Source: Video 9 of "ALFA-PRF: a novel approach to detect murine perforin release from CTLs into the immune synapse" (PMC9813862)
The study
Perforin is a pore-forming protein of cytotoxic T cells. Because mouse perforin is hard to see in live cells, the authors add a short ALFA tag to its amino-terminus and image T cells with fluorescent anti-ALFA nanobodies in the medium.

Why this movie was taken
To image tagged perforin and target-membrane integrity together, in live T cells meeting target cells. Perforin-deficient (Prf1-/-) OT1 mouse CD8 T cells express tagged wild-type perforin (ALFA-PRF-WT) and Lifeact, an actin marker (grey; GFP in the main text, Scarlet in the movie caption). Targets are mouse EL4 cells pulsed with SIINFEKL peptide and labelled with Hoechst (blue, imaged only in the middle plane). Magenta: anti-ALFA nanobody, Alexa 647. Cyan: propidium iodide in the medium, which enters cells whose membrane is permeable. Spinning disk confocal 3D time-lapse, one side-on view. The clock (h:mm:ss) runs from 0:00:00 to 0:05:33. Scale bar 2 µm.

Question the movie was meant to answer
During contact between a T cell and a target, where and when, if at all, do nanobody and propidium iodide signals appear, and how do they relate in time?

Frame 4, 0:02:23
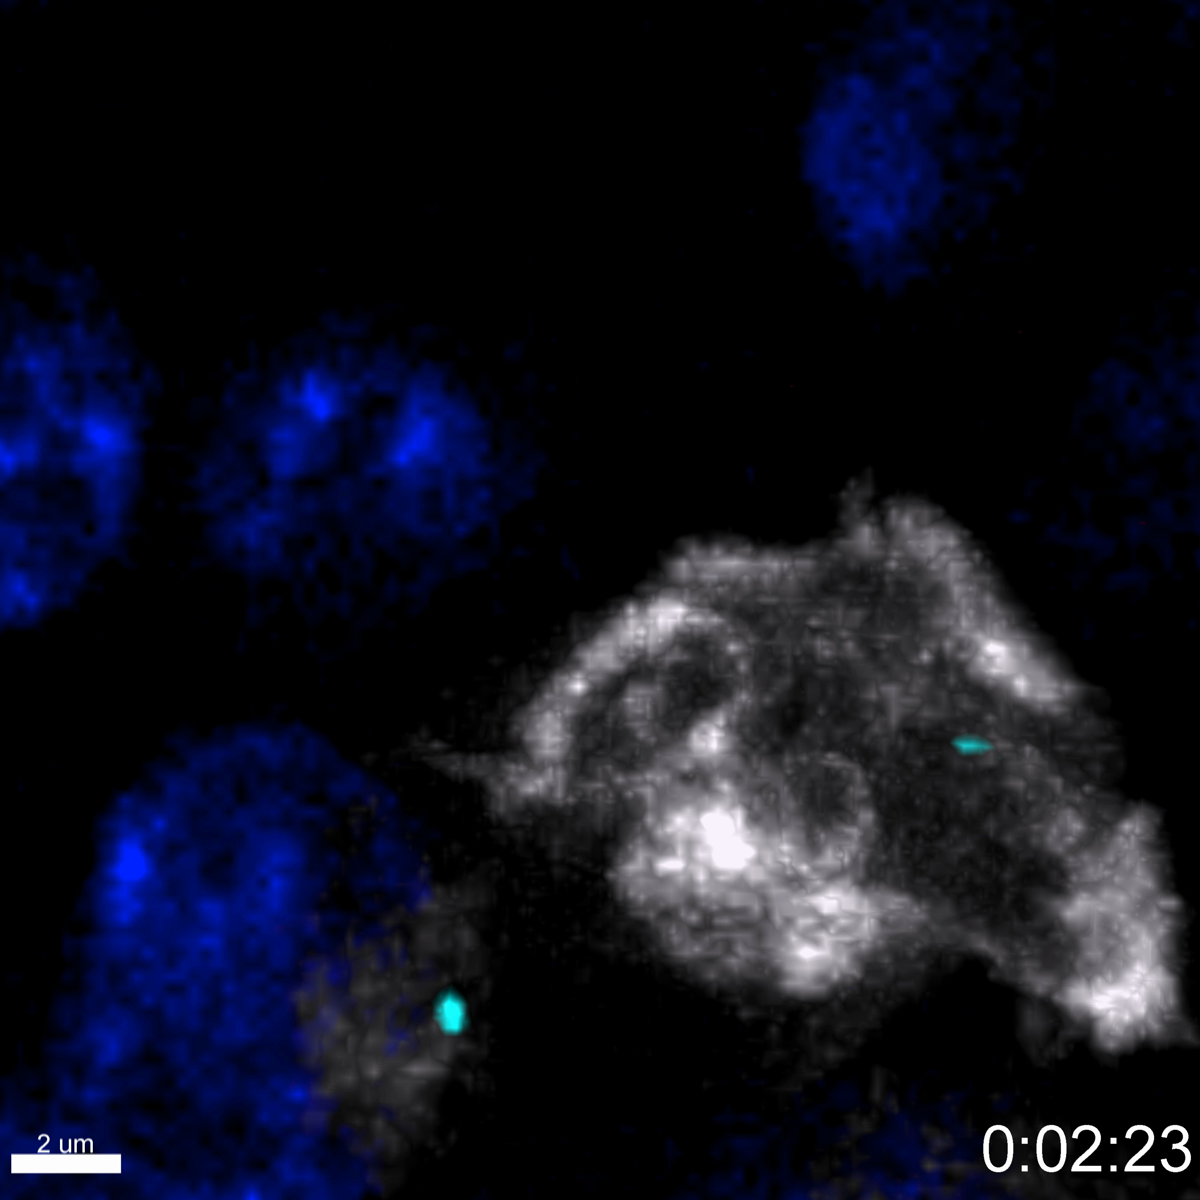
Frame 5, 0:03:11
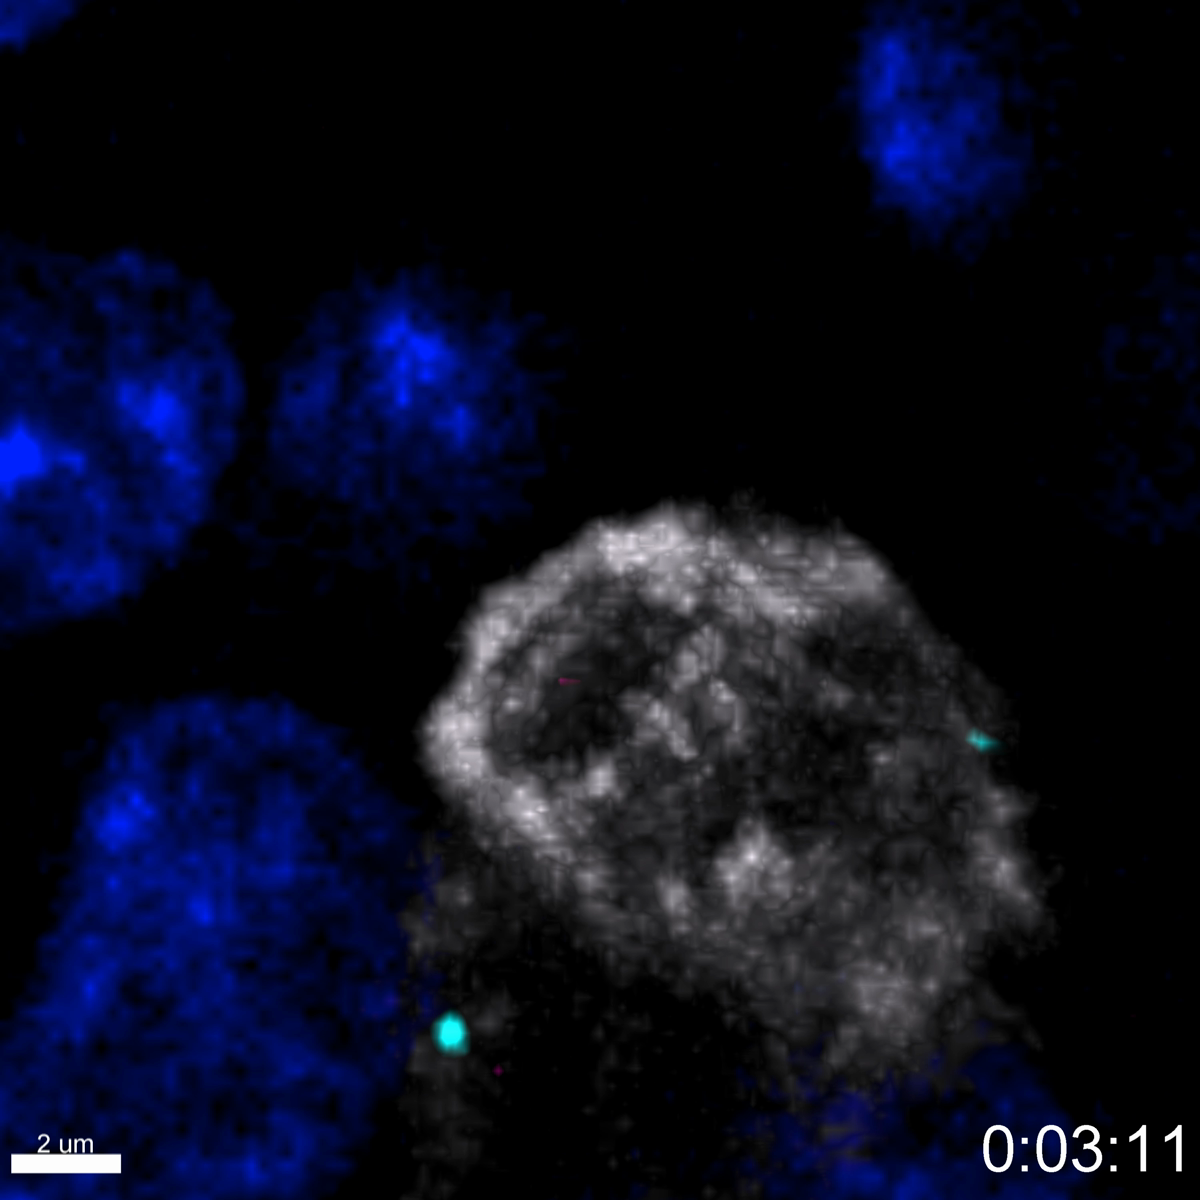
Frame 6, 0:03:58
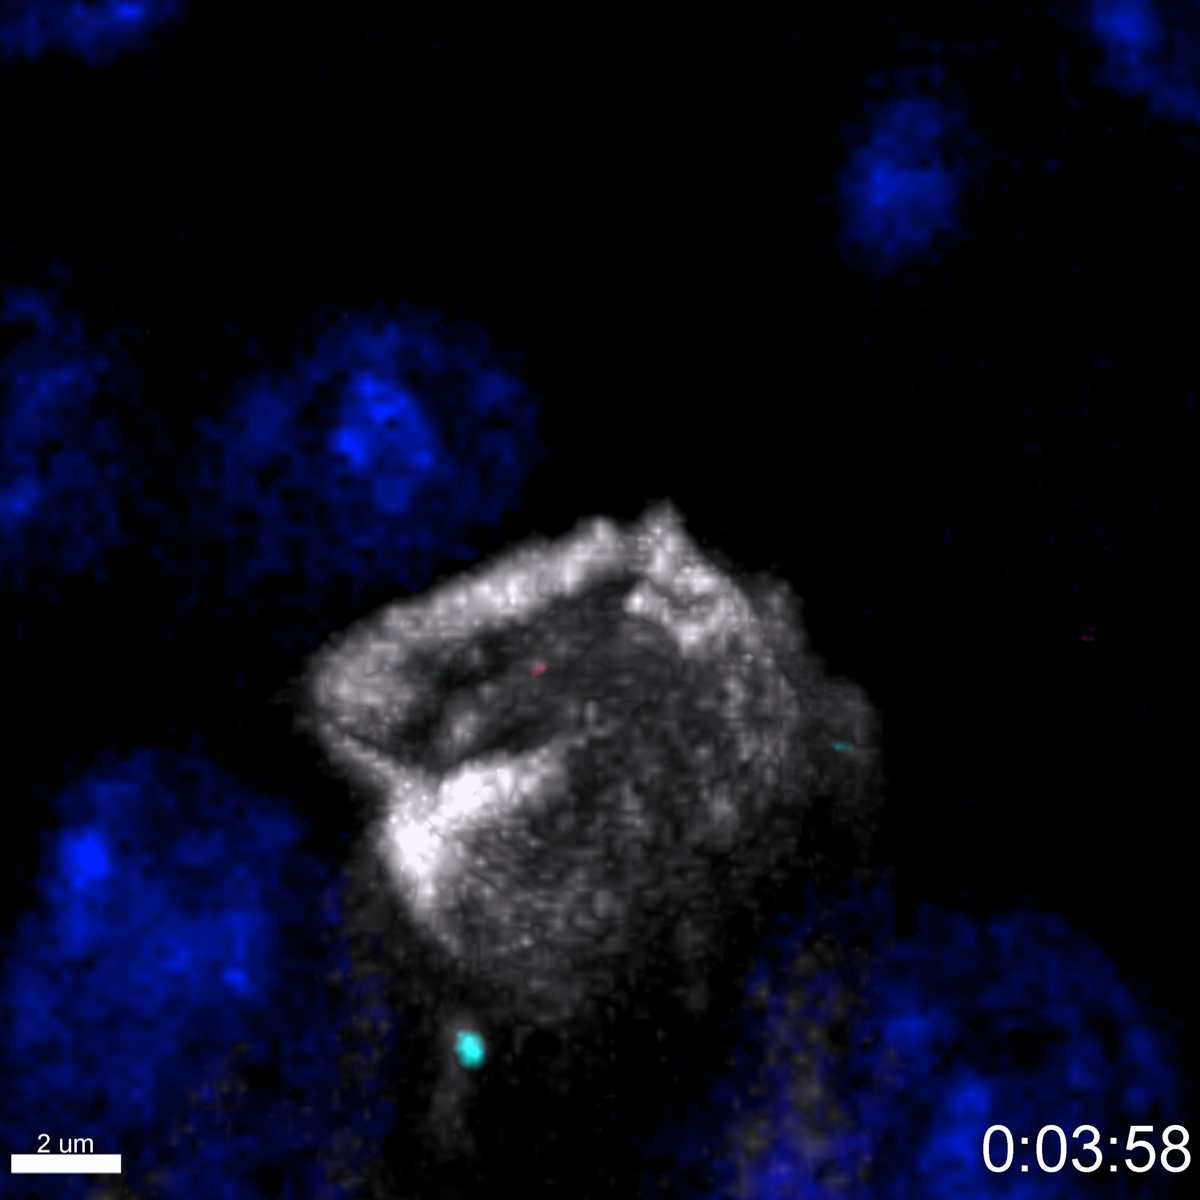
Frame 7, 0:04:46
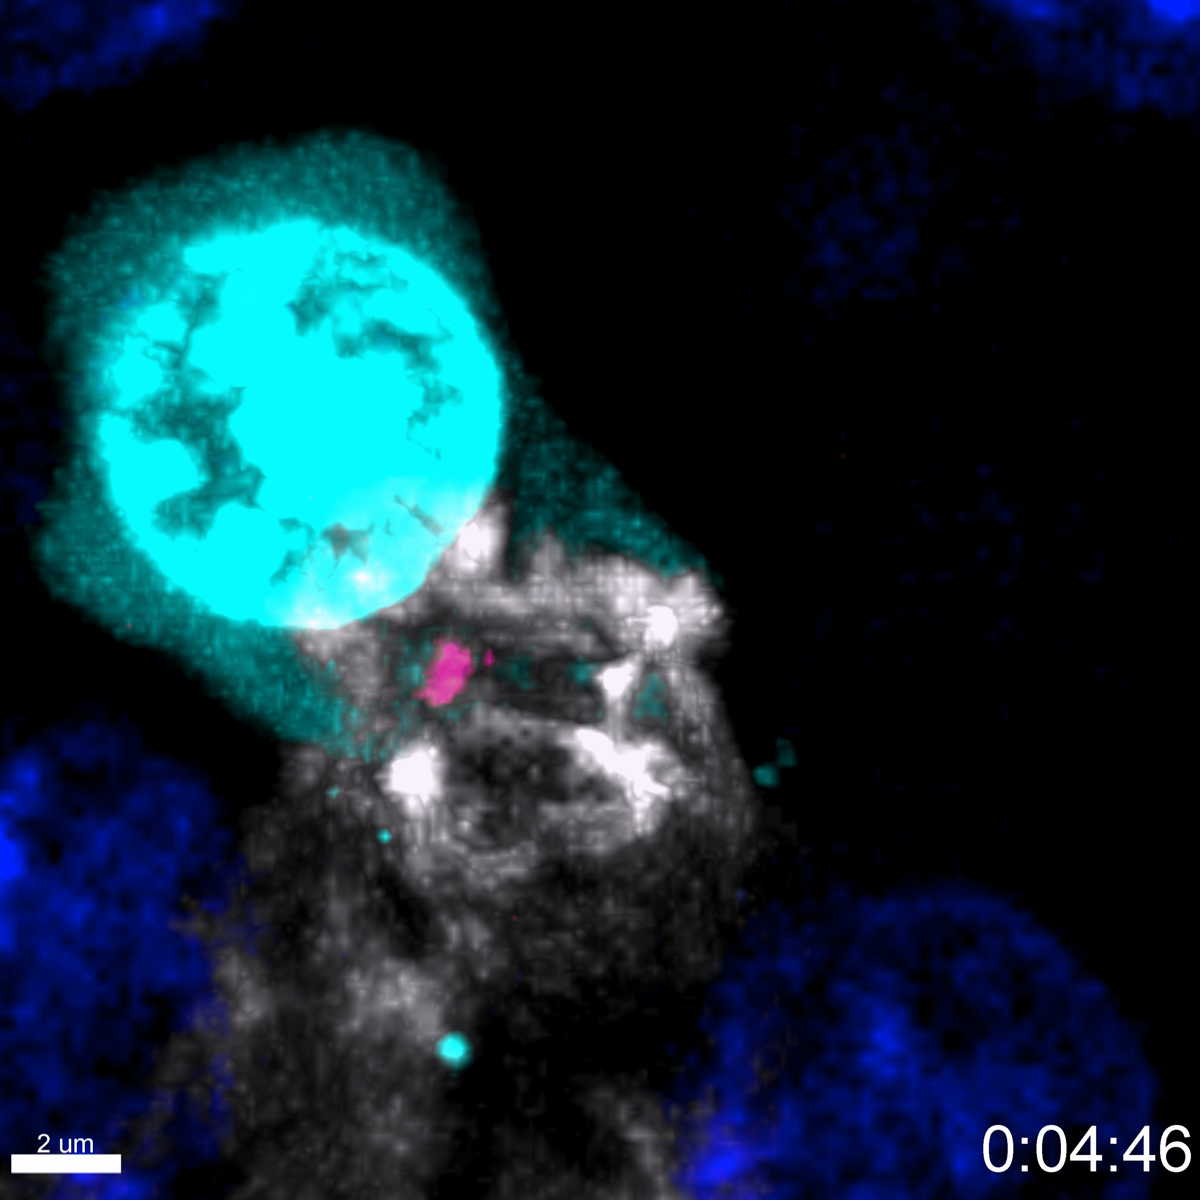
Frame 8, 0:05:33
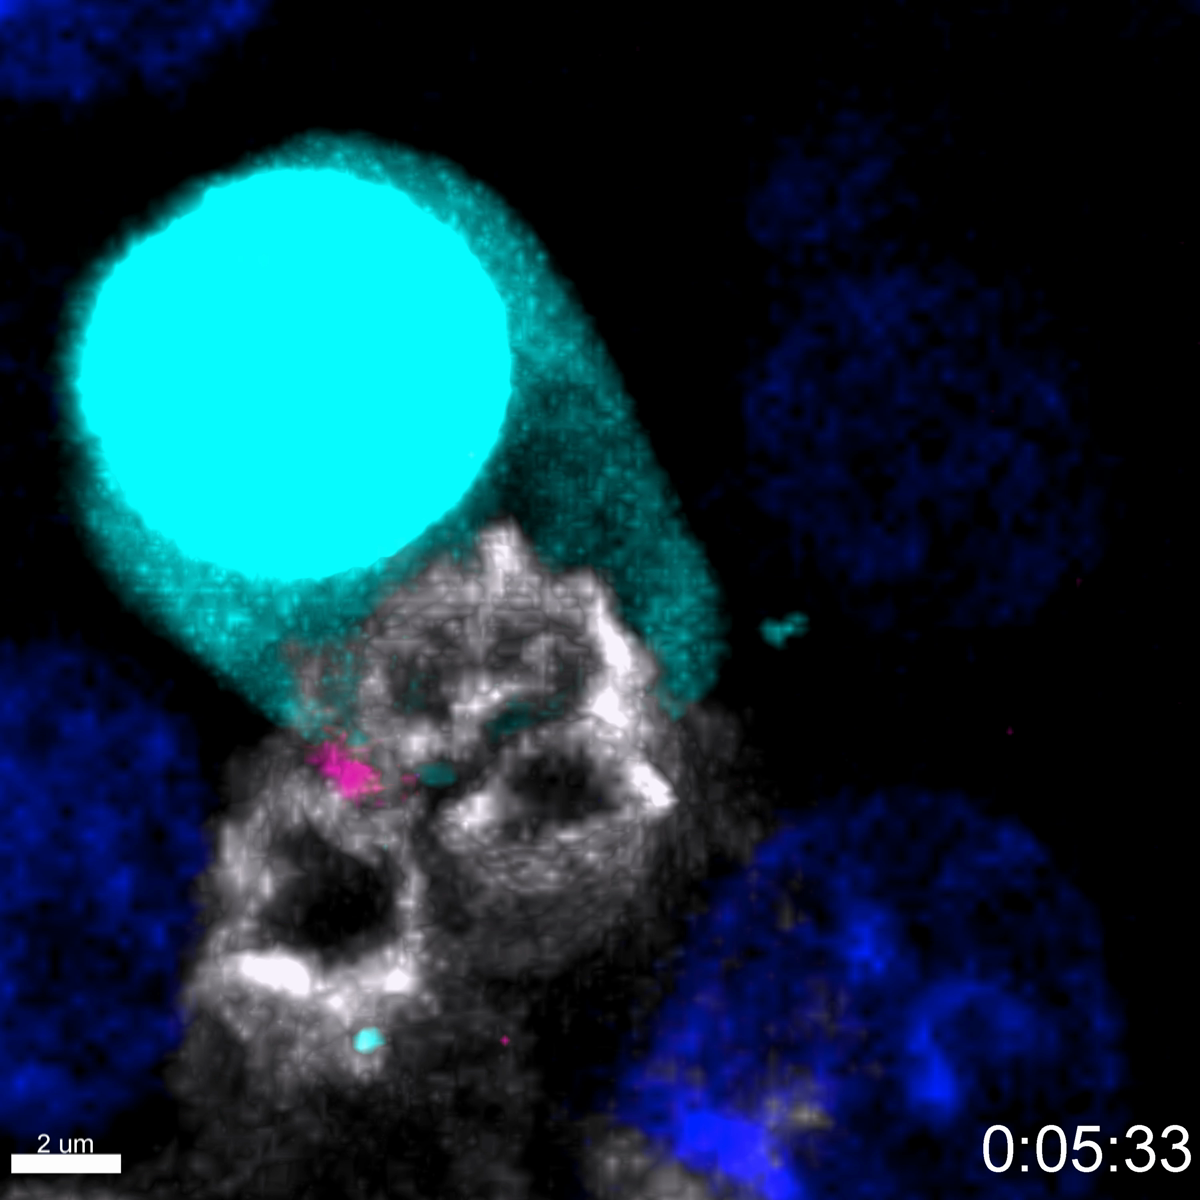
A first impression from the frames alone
Exposed perforin patch moves to the border between the target's tip and a newly formed actin ring, and a debris spot shifts the same way. Seen: between 0:04:46 and 0:05:33 the compact nanobody cluster moves roughly 2.5 µm, away from the target nucleus and against the small shift of the T cell front. It ends at the upper rim of a new Lifeact ring, where the target's body tapers. The bright propidium iodide spot below, nearly fixed until 0:04:46, shifts about 1.5 µm to the same side and ends at the ring's lower rim. Inference: one moving structure, either a side lobe of the T cell or a second Lifeact-positive cell, may have carried both. The perforin patch would then be a coherent object on a cell surface or a shed particle, not only pores fixed in the target membrane. Established: cytotoxic T cells can release perforin in glycoprotein-shelled particles (supramolecular attack particles). Nothing here identifies one. A replacement release or a collective shift of the cells remains possible.

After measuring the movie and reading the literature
Released perforin signal changes place beside dying target
In one killing event, released perforin marked one spot beside the dying target and, 47 seconds later, a spot 2.6 µm away; whether the same deposit moved or a new one replaced it cannot be told, and a nearby debris spot did not move in the same way.

The tests this finding most needs cannot be run. Frames are 47 s apart, frames 9 and 10 repeat frame 8, and only one projection is given. What follows is one step of one killing event.

A cytotoxic T cell meets a target, the target fills with propidium iodide, and a compact patch of released perforin appears. In the next frame the patch is 2.63 µm away, similar in area and total signal, with its long axis turned. The old site is empty at display threshold. Neighbouring nuclei drift upward, the wrong way to explain it. The change of place is therefore real. That one object moved is inference.

The proposed shared carrier fared worse. The debris spot does jump 1.58 µm, after five slow steps, but in a direction about 50° from the patch, and the two end 2 µm closer together. Both small dye specks near the ring's upper rim in projection barely move. One rigid carrier is excluded in this projection; a deforming one, or objects at other depths, is not. The ring was not wholly new either: a Lifeact-positive column stood there one frame earlier, and a smear separate from the T cell is visible from 1:35. A second cell or a lobe both fit.

In the merged movie the T cell hides part of the target. The dye-only panels of Figure 6A put the patch over the target's tail, about 0.9 µm inside its lower edge, and then at the tail's tip. It adjoins target dye at both times, but a fifth to a quarter of all actin pixels lie as close to the dye edge, so this supports attachment only weakly.

I lean, at 45%, to a deposit shifted as the contact changed shape. Two results speak against it: the target's tip hardly moved, and on a coverslip the main deposit stays within 0.2 µm for 9 min. The same coverslip cell strengthens the main rival, at 30%. There, a second deposit appears 2.28 µm from the first, which later fades within about 45-90 s. Old and new coexist for some minutes, however, whereas here the switch would have to finish within 47 s. In the non-lytic target movie the patch cannot be linked reliably between frames, so it is no repeat.

The paper displays the shift and describes only release before dye entry. Perforin-bearing particles that persist on membranes are known; nothing here identifies them. What is left as new is a single change of place. Faster 3D imaging with membrane dyes would decide.

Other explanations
(a) Replacement by a second release, about 30% (raised after). For: in Video 3 (1 of 1 cell) a second, brighter deposit appears 2.28 µm from the first, about 130 s later, at frame 110 against 84; the first then fades within about 45-90 s around frames 154-171. In Video 8 the patch is missing in frame 12. Against: in Video 3 old and new coexist for about 4 min and the bright deposits persist, whereas movie 9 needs complete loss plus a new similar signal within 47 s.
(b) Carried by the lobe or second Lifeact-positive cell that forms the ring, about 14%. For: ends at its upper rim; debris jumps in the same step; smear from frame 3. Against: different vectors, 2 of 2 specks nearly still; a deforming carrier or another depth is not excluded.
(c) Free nanobody aggregate or shed particle cluster, about 7%. For: Video 8 has free blobs of patch-like size. Against: no other large blob in movie 9. Attack particles are about 120 nm, so one particle cannot be resolved here and the patch would be a cluster; no marker was used.
(d) Drift, rendering or projection artefact, about 4%: drift has the wrong sign and Fig 6A shows the same shift; rotation in depth is untested.

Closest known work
Nearest opened: PMC9813862 (source, read in part). Same event, shift displayed but not described. Left as new: only that the perforin signal changes place by 2.6 µm in one step, in 1 event.
PMC7505973 (opened; commentary on Bálint 2020): attack particles of about 120 nm stay attached to the target-like membrane after T cell removal. Same: persistent deposits. Differs: no displacement on a permeabilised target.
PMC8873490 (opened, passages): granules that release soluble contents or intact particles. Differs: origin, not later movement.
PMC6881447 (opened, passages): phosphatidylserine on the T cell sequesters perforin; allows a deposit on the T cell side. Differs: no such movement.
PMC7614748: searched inside for perforin, no match. PMC7519227: abstract opening only, not opened.

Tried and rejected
Field drift (wrong direction). Rigid common carrier (different vectors). T cell front motion by template matching: weak (ncc 0.37-0.46), no displacement claimed. First Video 3 mobility test: contaminated by time stamp and bar; pooled nearest-neighbour distances after masking still have a long tail (99th percentile about 23 px) because deposits appear and vanish, so only individual sites were used. An earlier estimate of 0.4-1.1 µm patch shifts per step in Video 8 is withdrawn: relative to the bright tubulin focus, distinct objects appear, vanish or change place and cannot be linked. The claim that the patch lies exactly on the target outline at both times is narrowed. First specks at 3:11 and 3:58 are no brighter than stray specks in the same frames, so no track was built on them. En face depth was not measured, as its view axis is not given.

